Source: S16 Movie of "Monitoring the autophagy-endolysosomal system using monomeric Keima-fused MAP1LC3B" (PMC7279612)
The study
The authors made transgenic mice expressing mKeima-LC3B, the autophagy protein LC3B fused to a pH-sensitive, acid-stable fluorescent protein, and tested it as a reporter of the autophagy-endolysosomal system in the mice and in cultured mouse embryonic fibroblasts (MEFs) made from them.

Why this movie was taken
It belongs to a set of medium-switch experiments with and without chloroquine (CQ, 50 µM), a lysosomotropic drug. Live mKeima-LC3B MEFs were kept in nutrient-rich medium (DMEM) + CQ for 60 min, then switched to starvation medium (EBSS) + CQ. The exact moment of the switch within the movie is not stated. Single merged panel, confocal: green is mKeima excited at 458 nm (neutral pH signal), red is mKeima excited at 561 nm (acidic pH signal). Z-stack of 2, captured every 5 s; printed clock runs from 0 to about 5 min 28 s. Many frames in the file are repeats. Scale bar 20 µm.

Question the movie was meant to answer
With CQ present throughout, does the green/red balance of the mKeima-LC3B signal change when the medium is switched, and if so when and where?

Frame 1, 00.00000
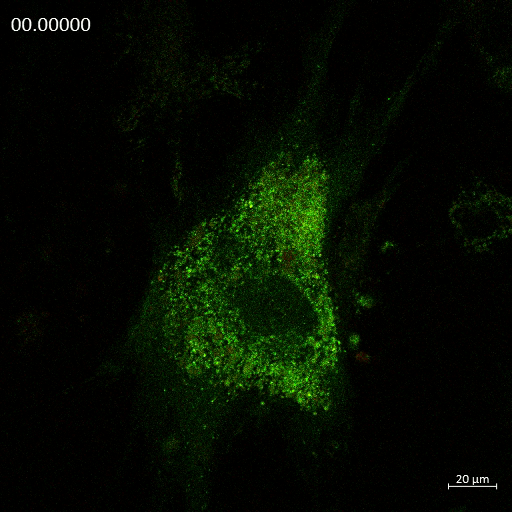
The fibroblast is probably holding much of its mKeima-LC3B in organelles that are no longer acidic, as expected after prolonged chloroquine. LC3B normally cycles between a soluble form and a lipid-anchored form on autophagosome membranes. When autophagosomes fuse with lysosomes, the proton pump (V-ATPase) acidifies the contents and hydrolases digest them, but mKeima survives and, with a pKa near 6.5, shifts its excitation toward 561 nm [PMC6936337]. Chloroquine, a weak base, becomes protonated in acidic organelles and is trapped there; this raises luminal pH and impairs fusion [PMC7900406]. Starvation in EBSS pulls the other way: in other MEFs amino-acid loss silences mTORC1, lets V-ATPase assemble and lowers lysosomal pH [PMC9385660]. The switch therefore asks whether starvation can restore acidity against the drug.

Here the neutral-pH signal dominates, in hundreds of fine puncta crowding the cytoplasm around the nucleus. Acid-channel signal is not confined to a few organelles: it runs through the same puncta at about a third of the neutral signal, somewhat higher above the nucleus. Part of it is probably the weak 561 nm excitation that neutral mKeima keeps, part residual acidity. A few patches, one beside the nucleus, stand out because neutral signal is low in them. The nucleus holds weak diffuse neutral signal, consistent with soluble LC3B. The neutral puncta could be unfused autophagosomes, alkalinized autolysosomes or chloroquine-stressed endolysosomes bearing LC3 on their outer face, where it would report cytosolic pH.

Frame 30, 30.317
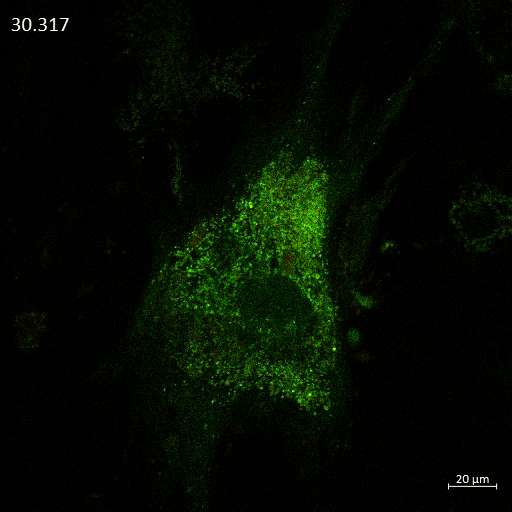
For the first 25 s the chloroquine-loaded fibroblast holds steady. Neutral mKeima-LC3B puncta keep crowding the perinuclear cytoplasm, and the few dim acidic patches, including the one beside the nucleus, neither grow nor brighten. The drug's block on acidification therefore looks stable, and the puncta largely keep their arrangement from frame to frame.

In the frame at 30 s, neutral signal drops abruptly in the cytoplasm flanking and below the mid-nucleus, while the puncta above are nearly unchanged. Fine puncta now appear over the lower nucleus, which was smooth before. The sharp, straight border cuts across nucleus and cytoplasm alike, which suggests the focal plane shifted partway through the scan, perhaps because the medium was being exchanged. Real acidification should move mKeima signal into the acid channel, yet no matching acid signal appears where the neutral signal fell. This dimming is therefore not evidence of LC3B degradation or a pH change.

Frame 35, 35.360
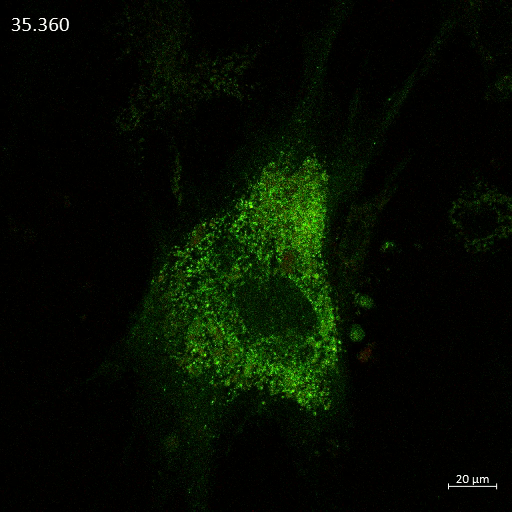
The fibroblast's autophagy-endolysosomal compartment shows no net pH response across this disturbance. Neutral mKeima-LC3B puncta are back within 5 s in the cytoplasm flanking and below the nucleus, and the lower nucleus is again smooth with only weak diffuse signal. Resynthesis or fresh lipidation of LC3B could not plausibly rebuild so many puncta that fast, and their return together with the nuclear outline strengthens the view that the focal plane had briefly moved.

Acid signal recovers in step with the neutral signal, so the balance across the cell is the same as before the dip, and the patches beside the nucleus and near the upper-left cell edge are unchanged. Two small rounded bodies just outside the cell margin have shifted by a few micrometres and look larger, as loose debris would if the fluid moved.

The jolt was probably the start of the medium exchange: companion movies of the same protocol, even with unchanged medium, show a similar brief dip. Chloroquine's neutral-dominated state has so far come through it unaltered.

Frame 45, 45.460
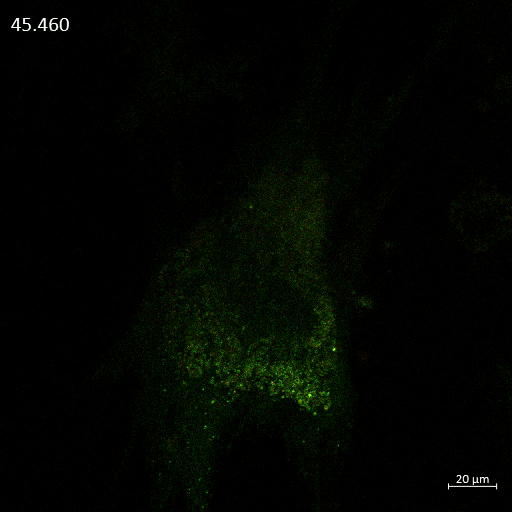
The fibroblast's mKeima-LC3B compartments have most likely slipped out of the optical section, and within what remains visible the balance has tipped slightly toward acid. At 40 s the neutral puncta, the smooth nucleus and the acidic patch beside it were all unchanged. Five seconds later neutral signal is down to about a third, most severely in the upper cytoplasm, and the nuclear outline and the patch beside it fade too. Lysosomal proteolysis could hardly clear so many organelles in 5 s, and neighbouring cells dim together, which points to a cause shared by the whole dish, probably the medium exchange. Puncta in the lowest cytoplasm and thin processes are best preserved, as expected if the plane now cuts nearer the substrate there.

Acid signal falls less than neutral signal, so the acid-to-neutral balance rises by about a fifth. The same is seen in the well-preserved lower cytoplasm, where neutral signal drops by about a third and acid signal by only about a seventh. Starvation medium arriving and briefly favouring proton pumping could do this. So could the exchange itself, since companion movies with unchanged medium show a smaller rise of about a tenth. A neutralization by chloroquine would have gone the other way.

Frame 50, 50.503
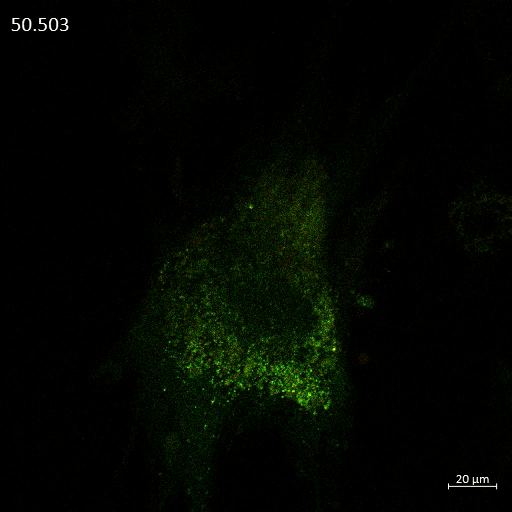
The fibroblast's mKeima-LC3B organelles were evidently still there during the dimming. Within 5 s, neutral puncta have brightened again below and on both sides of the nucleus, and the nuclear outline is clearer. The bright punctum at the cell's right margin and the one near its upper edge have kept their positions, so the same organelles are probably coming back into focus rather than new autophagosomes forming. The upper cytoplasm remains dim, so recovery is incomplete.

Acid signal returns ahead of the neutral signal: over the whole cell it is at nearly two thirds of its starting level, the neutral signal at about half. The balance therefore stays about a fifth more acid than before the disturbance. In the lower cytoplasm, where focus has nearly recovered, acid signal already slightly exceeds its starting level while neutral signal is still a tenth below. Puncta around the nucleus accordingly look mixed. A brief partial acidification as EBSS arrives would explain this. A slight difference in focus between the two channels, or another effect of the exchange, remains possible, and neutral signal still dominates.

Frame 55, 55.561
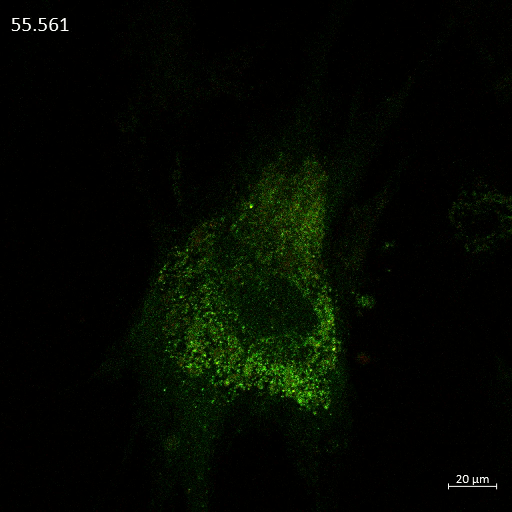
The fibroblast is recovering its mKeima-LC3B signal, but only partly, and with the balance still tilted toward acid. Neutral signal is back to about 70% of its starting level and acid signal to a little over 80%. Neutral puncta have brightened again to the left of the nucleus and, less fully, in the upper cytoplasm, and the nucleus is once more a bounded area with weak diffuse signal. The neighbouring cell at the right sharpens at the same time, so most of the gain is returning focus.

In the lower cytoplasm neutral signal is already back to within a few percent of its starting level, yet acid signal there is about a tenth above it. Dimming alone no longer accounts for that difference, which suits a small acidification of some organelles after EBSS arrived. Same-medium exchanges in companion movies leave about half as much excess, so part of it may not be starvation. One small rounded body beside the cell margin has disappeared, as if swept away by the fluid, which supports a medium exchange here. Chloroquine is still holding most of the compartment near neutral.

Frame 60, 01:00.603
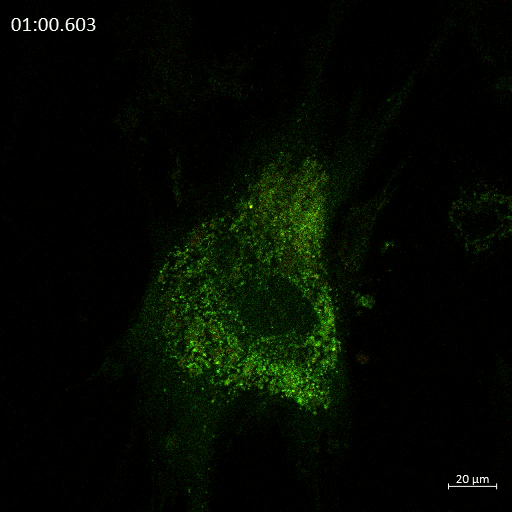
The fibroblast's chloroquine-loaded compartments are reappearing with mKeima-LC3B still mostly at neutral pH, but slightly more acid-weighted than before the disturbance. Neutral puncta now resolve individually through the upper cytoplasm, where there was only haze 5 s ago, and the nucleus stands out as a clearer, smooth area. The right-hand neighbour sharpens too, so returning focus explains this better than a burst of LC3B lipidation in one cell.

Neutral signal has reached about 80% of its starting level and acid signal over 90%, so the acid-to-neutral balance is still about 15% raised, though less than 10 s ago. The bright punctum near the upper cell edge is also more mixed than it was at the start. The acid patches above the nucleus and at the upper-left cell edge lie where they lay before and are probably the same structures. The small tilt is spread through the puncta rather than confined to the patches. It could be a short-lived starvation response already giving way to chloroquine, or an after-effect of the exchange that is fading.

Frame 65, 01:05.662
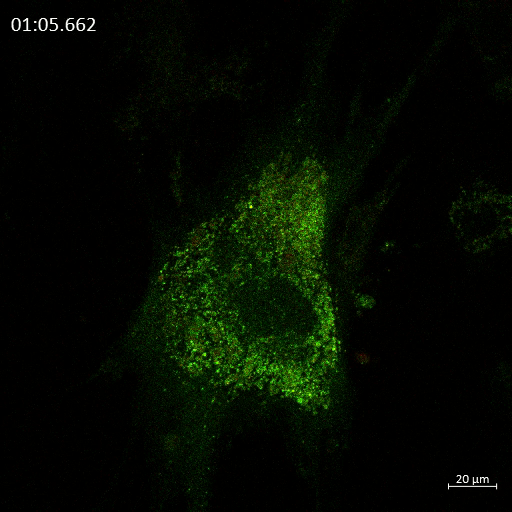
The fibroblast keeps its mKeima-LC3B mostly in neutral compartments, and the organelles above the nucleus are still coming back into view. Neutral signal there strengthens by about a tenth, while puncta beside and below the nucleus change little. Acid signal over the whole cell has regained its starting level although neutral signal remains more than a tenth below, so the balance is still slightly acid-weighted and continues to relax. Returning focus should restore both channels, so the remaining difference may reflect a small acidification that chloroquine is now reversing, or an after-effect of the exchange.

The acid patch above the nucleus becomes more compact and distinct. It lies about where the acidic patch beside the nucleus sat before the dimming, and the one at the upper-left cell edge is also sharper. These are probably the same structures, retaining some acidity despite chloroquine or autofluorescent. The right-hand neighbour also gains a little signal, as expected if the whole field is settling back into focus.

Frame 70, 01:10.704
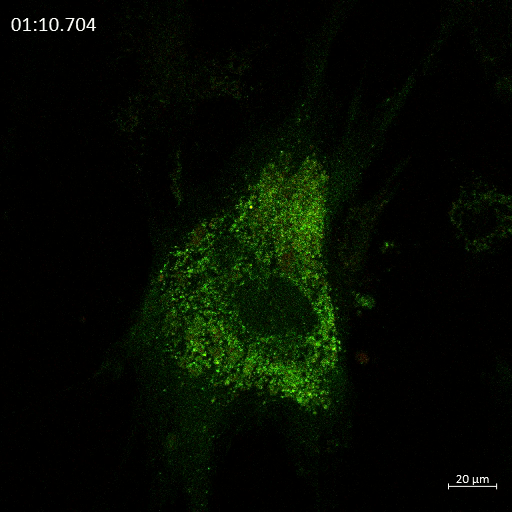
The fibroblast's mKeima-LC3B stays mostly at neutral pH while its organelles continue to return to the optical section. The nucleus now excludes puncta along a cleaner edge, and neutral signal in the upper cytoplasm gains another 5% or so, so refocusing is slowing but not complete. Acid signal over the cell is back at its starting level, neutral signal still a little under it, and the balance remains about a tenth more acid than before the disturbance.

The bright punctum near the upper cell edge keeps its position and carries both signals, and its acid share is now clearly above what it was in the first 25 s. It could be one organelle at intermediate pH that has been acidified a little against chloroquine, or a neutral and an acidic organelle too close to resolve and cut at a slightly different depth. If EBSS arrived with the disturbances, its first tens of seconds have at most nudged the balance and have not overcome the drug.

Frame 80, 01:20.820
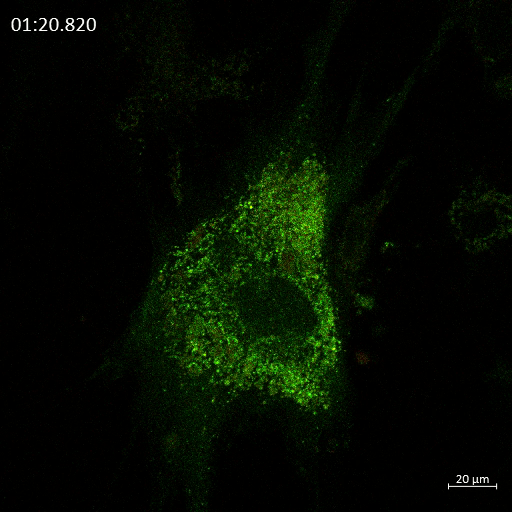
The fibroblast's small tilt toward acid continues to relax, and mKeima-LC3B remains mostly neutral. Neutral signal has recovered to within about 5% of its starting level and acid signal is marginally above its own, so the balance is now less than a tenth higher than before the disturbance. The acid patches above the nucleus, at the upper-left cell edge and in the lower-left cytoplasm hold their places without spreading.

Definition improves too: puncta to the left of the nucleus resolve as short chains and arcs, some curving around small dark spaces near the upper-left acid patch. Those spaces could be swollen endolysosomes, since in other work chloroquine trapped inside them draws in water. They could equally be gaps between organelles, and their clarity here probably reflects better focus rather than new vacuoles.

The punctum near the upper cell edge keeps its neutral signal while its acid signal slips back a little from its high at the start of this interval, so it is becoming slightly less acid rather than leaving the section. Chloroquine's block appears to be reasserting itself, if it ever weakened.

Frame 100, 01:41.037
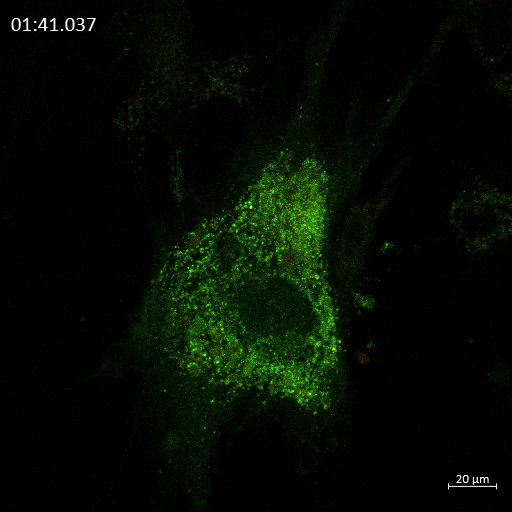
The fibroblast spends these 20 s close to a steady state, with mKeima-LC3B still mostly neutral. Neutral and acid signals both creep up by about 3%, as the last focus recovery would produce, and their balance stays slightly above its level before the disturbance without rising further. The acid patches keep their places. The one above the nucleus is several micrometres across and lacks the puncta that fill the cytoplasm around it. That is large for a single ordinary lysosome, so it may be a cluster or a chloroquine-swollen compartment that kept some acidity, though autofluorescent residual material is also possible.

The mixed-signal punctum near the upper cell edge stays bright throughout and fluctuates in its acid share without trend. This suits an intermediate pH or two overlapping organelles, and shows no progressive acidification.

Outside the cell, a rounded neutral body appears beside the right margin, then shrinks and fades, probably a shed cell fragment drifting through the optical section. If starvation has begun, chloroquine's block on acidification still appears largely to hold.

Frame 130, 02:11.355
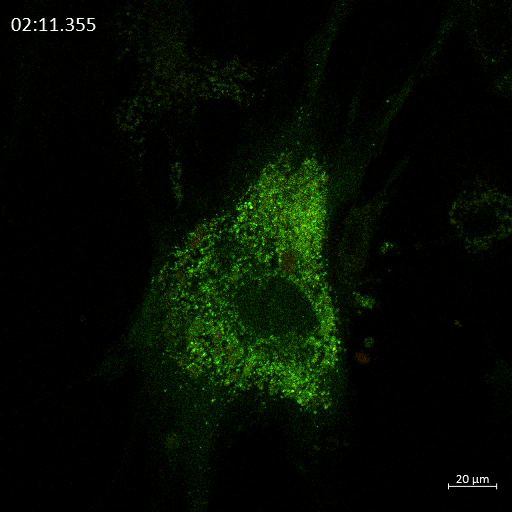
The fibroblast holds its chloroquine-loaded state for another 30 s, with mKeima-LC3B still mainly neutral. Neutral signal is fully back at its starting level, and the small excess of acid signal left by the disturbance is about 6%, no greater than companion movies show after an exchange of unchanged medium. The acid patch above the nucleus becomes better bounded against the puncta around it, and the nuclear edge sharpens too, so a slight further change in focus is likelier than new proton pumping. The patch is a single smooth area about 6 by 8 µm. Neutral signal inside it is weak and diffuse, much as over the nucleus, while acid signal is raised above the surrounding rim. A swollen endolysosome or a tight lysosome cluster would fit, and so would autofluorescent residual material.

A small body at the left cell edge, present since early on with both signals, looks acid-weighted for about 10 s and then mixed again, a passing fluctuation in one organelle or its focus. The punctum near the upper cell edge has returned to the mainly neutral balance it had at the start. If it was partly acidified around the switch, that has reversed, as expected with chloroquine still present.

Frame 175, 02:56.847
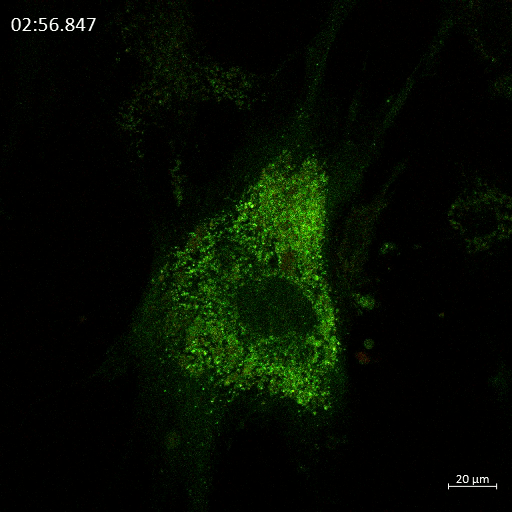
The fibroblast holds its neutral-dominated state for another 45 s, with no acid signal spreading through the mKeima-LC3B puncta. Both signals are flat, and so is their balance. Its acid patches above the nucleus and at the upper-left cell edge stay in place with similar size and intensity. That stability argues against both renewed acidification and further chloroquine neutralization of these compartments, and would also suit autofluorescent residual material.

The clearest local change is in a small space nearly free of both signals beside the patch above the nucleus. It was already there as a narrow slot at the start of the movie. It has since widened by roughly a quarter, mostly by about 2:15, and its core darkens further in the last 15 s or so, so that it now stands out. It could be a vacuole swelling under chloroquine, but organelles moving apart or a slight focus change would look the same. The left nuclear edge and the puncta beside it soften by the end, and the lower-left acid patches become less distinct, which favours a small change in focus. If EBSS arrived with the disturbances around 30–45 s, roughly two minutes of starvation have produced no lasting shift in pH beyond what a medium exchange alone can leave.

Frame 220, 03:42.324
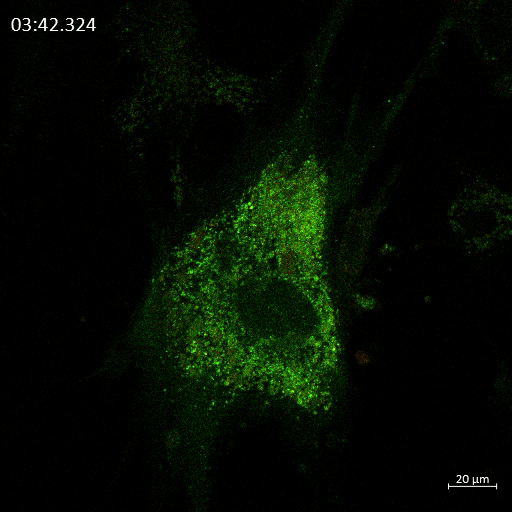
The fibroblast stays in its neutral-dominated state for another 45 s. mKeima-LC3B puncta still crowd the cytoplasm and the balance between neutral and acid signal is flat, so chloroquine's block on acidification appears to hold. The acid patches above the nucleus and at the upper-left cell edge keep their places and approximate sizes. Those in the lower-left cytoplasm become visible again over the last 15 s or so, while the nucleus looks slightly darker and better bounded. The same organelles returning to the optical section would explain this more simply than new proton pumping.

The small signal-poor space beside the patch above the nucleus remains, fainter in some frames, but does not clearly enlarge. It may therefore be a stable vacuole or a gap between organelles, and offers no evidence of continuing chloroquine-driven swelling. If EBSS arrived around 30–45 s, about three minutes of starvation have produced no sustained acidification; autophagosome formation without acidification would be hard to see among so many existing puncta.

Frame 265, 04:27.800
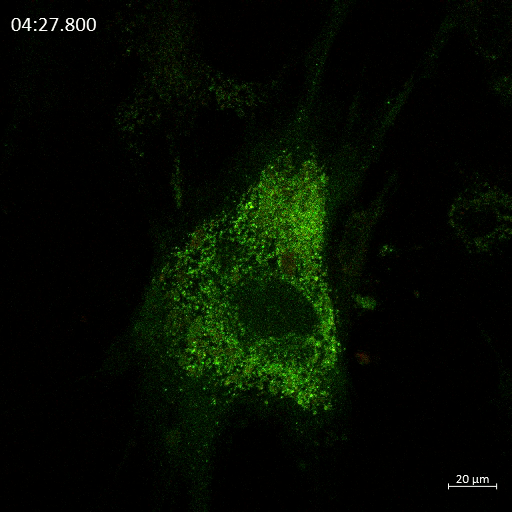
The fibroblast remains in its neutral-dominated state for another 45 s, with no spread of acid signal into the mKeima-LC3B puncta. Neutral signal falls by about 2% and acid signal by about the same, and the upper-left neighbour dims too, so the balance does not move. Bleaching or a small focus change is therefore likelier than acidification or LC3B turnover.

The acid patches above the nucleus and at the upper-left cell edge stay put. The first looks a little better bounded at the end, within its earlier fluctuation. The small mixed-signal body at the left cell edge stays in place, with an acid share that flickers but does not climb. It is probably one organelle of intermediate pH near the edge of the section, and no sign of a cell-wide response.

The signal-poor space beside the nuclear patch has not grown and ends less distinct, which further weakens the idea of a swelling vacuole. If EBSS arrived around 30–45 s, nearly four minutes of starvation have not visibly overcome chloroquine.

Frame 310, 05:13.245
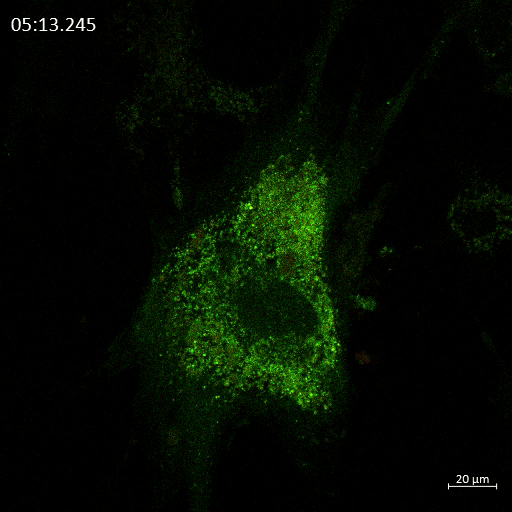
The fibroblast ends this 45 s interval still in its neutral-dominated state, with no step or gradual spread of acid signal through the mKeima-LC3B puncta. Neutral signal drifts slightly lower in the puncta left of the nucleus and in the upper-left neighbour, without a matching acid gain, so slow bleaching or a small focus change still explains it better than acidification or LC3B turnover.

The acid patches above the nucleus and at the upper-left cell edge keep their places. The first looks a little fainter at the end, within its earlier fluctuation.

The small signal-poor space beside that patch is distinct again at about its former size. Its earlier fading was therefore probably focus, and the space looks like a lasting vacuole or gap rather than one that is swelling.

If EBSS arrived around 30–45 s, about four and a half minutes of starvation have not visibly restored acidity against chloroquine. A slower response remains possible, and this movie alone cannot show what starvation would do without the drug.

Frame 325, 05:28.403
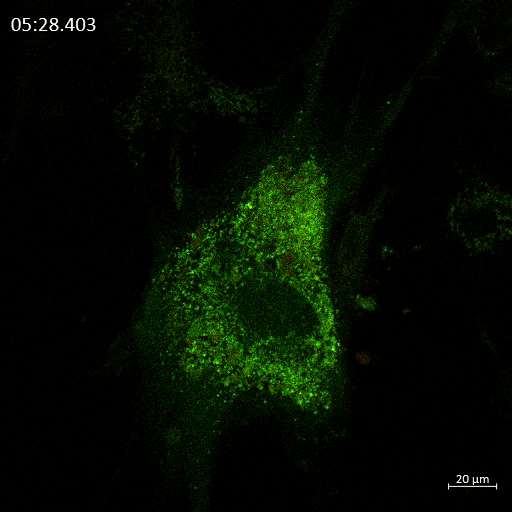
The fibroblast ends the recording much as it began, with mKeima-LC3B mostly in neutral compartments. Over these last 15 s, neutral puncta still crowd the perinuclear cytoplasm, while the acid patches above the nucleus and at the upper-left cell edge stay in place without spreading. The signal-poor space beside the nuclear patch keeps its size, and the slightly crisper nuclear edge is within the earlier focus drift.

Across the movie, the large changes were the dimmings around 30 and 45 s. The second came with a rise of about a fifth in the acid-to-neutral balance, which mostly faded by about 1:20. The balance now stands only about 3% above its start. If these mark the switch to EBSS, starvation caused at most a brief, small acidification and no sustained one within about five minutes. That fits chloroquine continuing to buffer the lumens, whatever V-ATPase is doing. In the companion movie where the drug was withdrawn at the same switch, the balance rose about 2.6-fold, so these organelles can re-acidify when chloroquine leaves. New unacidified autophagosomes could be hidden among existing puncta. The result therefore concerns acidity and does not show that starvation signalling failed.

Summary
The fibroblast carries LC3B on autophagosomes and other endolysosomal membranes, and mKeima reports whether it sits at neutral or acidic pH. V-ATPase normally acidifies these organelles. Chloroquine, trapped inside as a protonated base, opposes this and, in other work, also impairs autophagosome–lysosome fusion [PMC7900406]. At 0 s the cell is dominated by neutral puncta packed around the nucleus, with acid signal through the same puncta at about a third of the neutral level and a few acid-weighted patches.

At 30 s neutral signal fell in part of the cell and was back by 35 s. At 45 s a broader dimming affected neighbouring cells too. The same structures reappeared, so the organelles probably left the optical section while the medium was exchanged. Acid signal fell less and returned sooner, so the acid-to-neutral balance rose by about a fifth at 45–50 s and relaxed to within a tenth of its start by about 1:20. Neutral signal was fully back by about 2:10. From then to 5:28 the balance drifted from about 6% to 3% above its start, while both signals declined slightly, probably from bleaching or focus.

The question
With chloroquine present, the balance changes only briefly and slightly, from 45 s, through most of the main cell; I see no sustained acidification. The switch is unmarked, but companion exchange movies show the same brief dip, recovery and larger dimming, so 30–45 s is its likely time. Exchanges of unchanged medium (DMEM or EBSS) also raised the balance, by about a tenth at peak, so only about half of the rise here may be a starvation response, and the late residue is no larger than theirs. When chloroquine was withdrawn at the switch to EBSS, the balance rose about 2.6-fold within about 75 s. That contrast credits chloroquine with the block. One main cell per condition, focus shifts and overlapping organelles limit certainty.

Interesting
First, the brief acid tilt. In the best-focused lower cytoplasm, neutral signal was back to within a few percent by 55 s while acid signal was about a tenth above its start. EBSS may briefly push acidification before chloroquine wins: in the companion movie switching from DMEM to EBSS with chloroquine, the balance first rose by over a third, then fell to half its start. Confidence is low, because the exchange itself contributes. Repeats with a same-medium chloroquine exchange and focus lock would test it.

Second, the acid patches above the nucleus (about 6 by 8 µm) and at the upper-left cell edge last throughout and lack puncta. They could be lysosome clusters, swollen compartments that resist chloroquine, or autofluorescent lipofuscin. A body outside the cell with persistent acid signal makes autofluorescence worth excluding. I am confident they persist, but not what they are. Non-transgenic MEFs, LAMP1 labelling and bafilomycin would help.

Third, a space nearly free of signal beside the nuclear patch is present from the start, widens by roughly a quarter by about 2:15 and darkens before 2:56, then holds. It may be a vacuole swollen by trapped drug, or only a gap; confidence is low. Full z-stacks with a fluid-phase dextran and a LAMP1 marker would distinguish these.

Fourth, the puncta largely keep their arrangement: the fine pattern's correlation falls only from about 0.89 between frames 5 s apart to 0.73 over two minutes. Crowded or drug-loaded organelles may move little. Tracking with and without chloroquine would test this.

